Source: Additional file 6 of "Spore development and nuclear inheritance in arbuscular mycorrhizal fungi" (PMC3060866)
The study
The authors use confocal microscopy of living spores to count nuclei in four arbuscular mycorrhizal fungi (root symbionts with many nuclei in a shared cytoplasm), and combine a mitosis inhibitor with live imaging to study how spores form and acquire their nuclei.

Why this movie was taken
It directly follows individual nuclei in real time in a live, developing spore of Glomus diaphanum and its attached hypha. The fungus was grown in vitro with transformed carrot roots; no inhibitor treatment is mentioned for this movie. Nuclei are the large green spots (SytoGreen dye); mitochondria are the small red spots (MitoTracker). The caption does not explain red signal outside the fungus or the dark round bodies. Single panel, 63x objective, one frame every 5 min, 90 min in total according to the caption; the printed clock runs from 0 to about 4200 s (70 min) in the usable frames. Some nuclei may lie out of focus. No scale bar is visible in the frames shown.

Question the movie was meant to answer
Do nuclei change position in the hypha and spore over time, and if so, how?

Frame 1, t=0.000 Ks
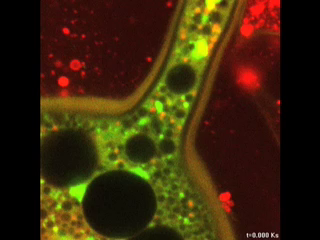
A young *Glomus diaphanum* spore is still in open continuity with the hypha that feeds it: granular cytoplasm runs through the neck with no septum across it, and the thick wall continues from hypha to spore. Arbuscular mycorrhizal fungi are coenocytic: cytoplasm and organelles move freely along the hyphae, and large numbers of nuclei migrate into forming spores (PMC3873462). Carbon travels through the mycelium largely as lipid droplets and glycogen (PMC5559270), the lipid being built on fatty acids supplied by the root. A spore could therefore gain nuclei by import, by division inside it, or both. This movie tests the transport side, asking whether individual nuclei shift, and whether they drift with the cytoplasm or are moved independently, for example by motors as in other filamentous organisms.

At the start, SytoGreen marks large nuclei in the hypha and smaller bodies in the neck that may be nuclei partly out of focus. Two strongly labelled bodies in the spore, probably nuclei, are pressed against the largest dark globule, one wedged between it and its neighbour and the other flattened along its surface. The unstained globules are probably storage lipid, which would make the spore crowded and force nuclei through narrow cytoplasmic lanes. MitoTracker-labelled mitochondria are scattered among them, conspicuous in the hypha. One frame cannot show the direction of any traffic.

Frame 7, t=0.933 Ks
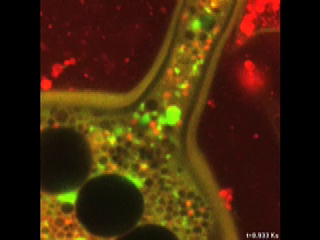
The hypha appears to be delivering a nucleus toward the spore, and quickly. The large SytoGreen-labelled nucleus that lay behind a dark globule in the hypha is, at 0.467 Ks, at the spore neck, about three nuclear diameters farther on, still trailing a similar globule and still notched by a small droplet on the same side. That makes it probably the same nucleus, though the sampling is too coarse to prove it. Moving together like this suits bulk cytoplasmic flow, but does not exclude motors.

By 0.933 Ks the nucleus has gone only about a fifth as far again, less than its own diameter, and has rounded up, so transport brakes sharply. The leading globule has left the focal plane, and the nucleus may be slowed by crowding where the neck opens into the spore. Mitochondria and the small SytoGreen bodies in the neck have been rearranged, and a smaller nucleus beside another globule follows in the hypha.

Inside the spore, the two nuclei stay pinned against the large globules and shift only with them. The largest globule's cross-section also shrinks by about a tenth and the upper spore wall shifts, so part of this is specimen or focus drift. Traffic is therefore regional: active in hypha and neck, weak among the large globules. No division is visible.

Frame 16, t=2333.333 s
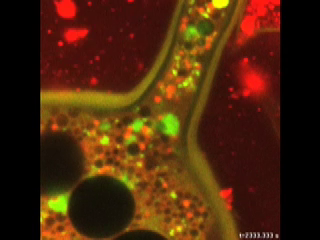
The cytoplasm is now creeping into the spore, slowly and fairly coherently, with nuclei carried in it. The large nucleus in the neck edges inward in small steps, with a droplet again indenting its spore-interior flank. Behind it, a smaller SytoGreen-labelled body and its neighbouring globule move toward the spore as a pair, keeping their spacing, which fits shared flow better than independent nuclear movement. A bright body also enters view farther back in the hypha. It carries both labels, so it may not be a nucleus.

Inside the spore, the large globules, the wedged nucleus and the small labelled bodies shift the same way, away from the neck's far wall, while contents near that wall barely move. Because the walls stay put, this is real internal displacement, making whole-specimen drift, suggested earlier, unlikely here. Inflow may be pushing the contents aside.

The nucleus flattened on the globule dims, probably by leaving focus. MitoTracker signal strengthens relative to SytoGreen, but dye uptake, bleaching or focus could explain that. No division is visible.

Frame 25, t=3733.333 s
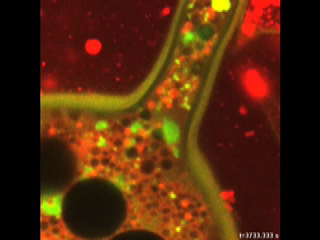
The large neck nucleus is being drawn out as it creeps into the spore. Most of its advance comes late in this interval, when it goes from rounded to elongated along the direction of entry, close to the neck's far wall and still beside its droplet. That suggests a soft nucleus deforming in a crowded passage, by flow drag or motor pulling; in the oomycete *Phytophthora*, stretched nuclei are typically those pulled along microtubules (PMC6775453), but this movie cannot tell the two apart. The small SytoGreen-labelled streak ahead of it was first faint and separate, so it may be a nuclear extension or another body entering focus. It is not evidence of division.

Mitochondria in the neck also advance. In the hypha, the nucleus and globule stay side by side, and the globule barely outpaces the wall. The wall beside the neck now shifts slightly the same way, about a third as far as the neck nucleus, so part of the movement in hypha and neck is specimen drift. Inside, the large globules and wedged nucleus keep shifting sideways, but more slowly, as mitochondria-rich cytoplasm occupies the space beside them.

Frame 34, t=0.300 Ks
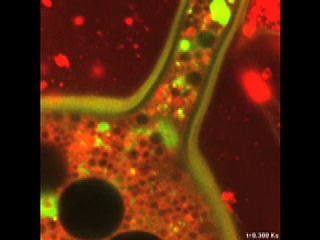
The hypha keeps feeding contents toward the spore, while the nucleus at the neck has stalled. The clock restarts after 4200 s and its steps shorten from about 467 s to 300 s, so a second recording begins; the small step across the break suggests a short gap. The hyphal nucleus and its globule still advance side by side, well beyond the slight shift of the walls, which supports shared cytoplasmic flow. The large bright body behind them advances too, bringing more of itself into the imaged field. SytoGreen now dominates it, making a nucleus or cluster of nuclei more likely than I thought, although its balance changes partly at the restart.

The neck nucleus moves no more than the wall and dims, and the streak ahead of it fades, probably because both are leaving the focal plane; whether they were connected stays open. The small SytoGreen bodies beneath the spore wall likewise barely move relative to it. Deeper inside, the large globules creep sideways, carrying the wedged nucleus partly out of the imaged field, while mitochondria-rich cytoplasm becomes more prominent beside them. Nuclear movement therefore remains regional and uneven. No division is visible.

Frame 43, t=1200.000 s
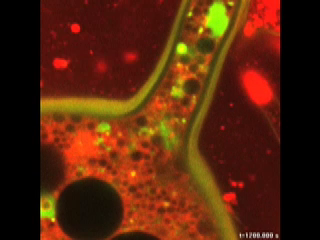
The hypha keeps moving its contents toward the spore, but not as a rigid plug. The small SytoGreen body nearer the neck and its globule advance together, farther than the nucleus-and-globule pair behind them and well beyond the slight wall shift. Farther back, the large bright body closes on the globule ahead until they nearly touch. It was cut off by the edge of the imaged field and has only now come almost fully into view, so its greater length here is not a shape change. It looks lobed and is about five times the area of the rounded nucleus at this focus, which fits a cluster of nuclei moving together better than one nucleus squeezed along the wall. Shared flow remains the simplest explanation, with crowding or separate motor pulling possibly producing the different speeds.

At the spore entrance, the neck nucleus stays in place but fades gradually into patchy streaks interspersed with MitoTracker signal. It is probably leaving the focal plane as mitochondria come into view, rather than fragmenting.

Inside, the small body beneath the spore wall holds its position, and the wedged nucleus and large globules barely creep sideways. No division is visible.

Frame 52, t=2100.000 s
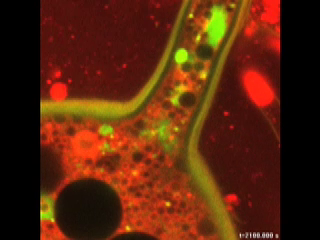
The hypha is still carrying nuclei toward the spore, steadily across the interval and well beyond the slight wall shift. The rounded nucleus and its globule keep step, while the globule nearer the neck travels about twice as far. The small SytoGreen body beside that globule lags and thins to a crescent along its flank, so their pairing is looser than I described. Flow probably varies along the hypha, with crowding or tethering holding some bodies back.

The large bright body is drawn out. Its leading end advances nearly twice as far as its rear and gains on the globule ahead, slipping as a taper between globule and wall, while the body narrows and lengthens by about a tenth each way. That fits a deformable nucleus or cluster squeezing through a gap. The rounded nucleus brightens and widens, probably by coming into focus.

The neck nucleus stays in place, fainter and more diffuse. Inside, the body beneath the spore wall moves little more than the wall. A MitoTracker-rich patch beside it rounds up around a darker core, perhaps mitochondria surrounding a droplet or vacuole, or a focus change. No division is visible.

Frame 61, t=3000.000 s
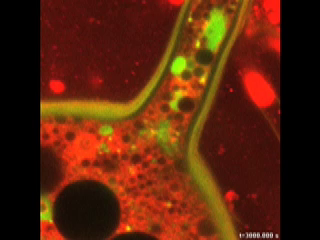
The hypha now carries its rounded nucleus toward the spore faster than the larger globule it had travelled with, so these two are not a fixed unit. The nucleus advances nearly twice as far, with its largest step early, and stretches into an oval along the hyphal wall. A small droplet and a faint SytoGreen patch beside it move almost as far, whereas the large globules and the large bright body across the hypha advance less. The cytoplasm probably flows faster in the lane left open by those globules, although motor pulling on the nucleus would look similar.

The globule nearer the neck has lost its earlier lead, so local speeds change over time. The SytoGreen crescent on its flank broadens again, suggesting that its thinning was reversible or a focus effect.

In the spore, the neck nucleus and the body beneath the wall hold position, while the largest globule creeps sideways. The MitoTracker-rich patch stays rounded until late, then spreads irregularly as its dark core shrinks, making a stable shell around a vacuole less likely. No division is visible.

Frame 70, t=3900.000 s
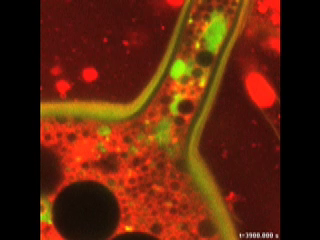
The hypha still creeps its contents toward the spore, with no surge, and the rounded nucleus slows from step to step. It again moves about one and a half to two and a half times as far as the nearby large globules, although the lead is now only about a tenth of its length, so a fast lane beside them remains possible rather than shown. The small droplet at its leading edge keeps pace with it while fading, so these two travel as a unit, probably in the same parcel of cytoplasm. The faint SytoGreen patch brightens against the nucleus's flank, perhaps a neighbouring nucleus entering focus. Nothing shows it budding from the rounded nucleus.

The large bright body dims while its length and width hold and both ends creep forward by similar amounts. Focus change or bleaching explains that better than compression behind the globule.

At the spore entrance, the faint neck nucleus stays in place, as does the body beneath the wall apart from a slight sideways shift. The MitoTracker-rich patch loses its dark core and becomes diffuse, further weakening the vacuole idea. Labelled particles outside the wall appear and move, but they are not evidence of fungal transport. No division is visible.

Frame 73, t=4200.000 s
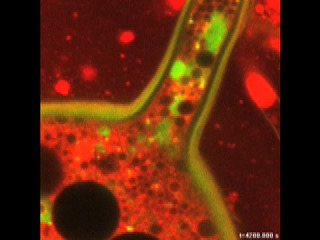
The hypha barely advances its contents over this single five-minute step. The rounded nucleus, the nearby globules and the large bright body creep toward the spore by similar small amounts, little more than the uncertainty in their positions. The nucleus gains no clear lead, so this step does not support a persistent fast lane beside the globules. The step is as short as the last ones of the preceding interval, so inflow has probably slowed, although one step alone could not separate that from its normal unevenness.

In the spore, the neck nucleus, the body beneath the wall and the large globules essentially hold position. Most small droplets beneath the wall keep their places too, and only a few shift slightly or fade. The whole cytoplasm there is therefore nearly still over this step, so the resting nuclei need no special tethering to explain them. The large change among labelled particles outside the wall has no counterpart inside, so it says nothing about nuclear transport. The faint SytoGreen patch remains against the rounded nucleus, and no division is visible.

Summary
The spore and hypha share one open cytoplasm, so nuclei, mitochondria and probable lipid globules can pass through the unseptated neck. In the first recording, a large hyphal nucleus probably travelled about three nuclear diameters to reach the neck by 0.467 Ks, then braked sharply, crept inward through 2333 s and elongated by 3733 s. It then stalled and faded, probably leaving the focal plane. The clock restarted after 4200 s, with steps of 300 s instead of about 467 s. In the second recording, the rounded nucleus and its neighbours continued toward the spore, most clearly between 1200 and 3000 s, at an average speed about twenty times slower than that first rapid step. From 3000 to 4200 s its steps shrank further, still ahead of the wall drift, while the large globules advanced only slightly more than the walls. Inflow therefore slowed, whether from filling, crowding or the stress of imaging.

Slow, uneven cytoplasmic flow is the simplest explanation, with crowding or tethering holding some bodies back, although motors remain possible. Inside the spore, the wedged nucleus shifted sideways with the large globules, mainly in the first recording, while mitochondria-rich cytoplasm spread beside them. The small SytoGreen body beneath the spore wall probably slid inward early in the first recording, then stayed put. No division was visible.

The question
Yes, nuclei change position, and the movie answers this clearly for the hypha and neck. From 0 to 0.467 Ks what is probably one nucleus travels to the neck. From 1200 to 3000 s the rounded nucleus advances toward the spore well beyond wall movement. Within the spore, the wedged nucleus moves with its globules between 0 and 2333 s, part of the earliest shift being drift of specimen or focus.

The "how" is answered only partly. Shared direction suggests bulk flow, but unequal speeds also fit motors, tethering or obstruction. No nucleus is followed through the neck deep into the spore, and one focal plane with minutes between frames could miss divisions, so the movie supports import without showing how much it contributes.

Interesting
1. Nuclei deform against their surroundings: one is wedged between globules, another flattened, and the neck nucleus is notched by a droplet and later elongates. Soft nuclei could help passage through crowded lanes. I am fairly confident of the deformation, less of its benefit. In an oomycete, microtubule-dependent pulling stretches nuclei (PMC6775453), so a microtubule inhibitor, with a nuclear-envelope dye and a lipid dye in three dimensions, would test pulling against squeezing.

2. The large SytoGreen body in the hypha has more than twice the area of the rounded nucleus even when that nucleus is in best focus, looks lobed at 1200 s and tapers by 2100 s. In the paper's z-stack of another *G. diaphanum* spore, nuclei are round and fairly uniform, and labelled objects this large relative to the typical nucleus are rare. A cluster travelling together is therefore more likely than one large nucleus; I am moderately confident. Fast z-stacks and DNA-content measurement would separate these.

3. MitoTracker signal roughly doubles in the spore cytoplasm while SytoGreen there falls by about half and the MitoTracker-channel signal in the surrounding medium rises only about one and a half times. A patch briefly rounds around a dark core before becoming diffuse by 3900 s. Mitochondria may accumulate where storage is active, but dye uptake, bleaching, loss of membrane potential or focus could explain it; my confidence is low. A potential-independent mitochondrial label, fixed exposure and z-stacks would help.

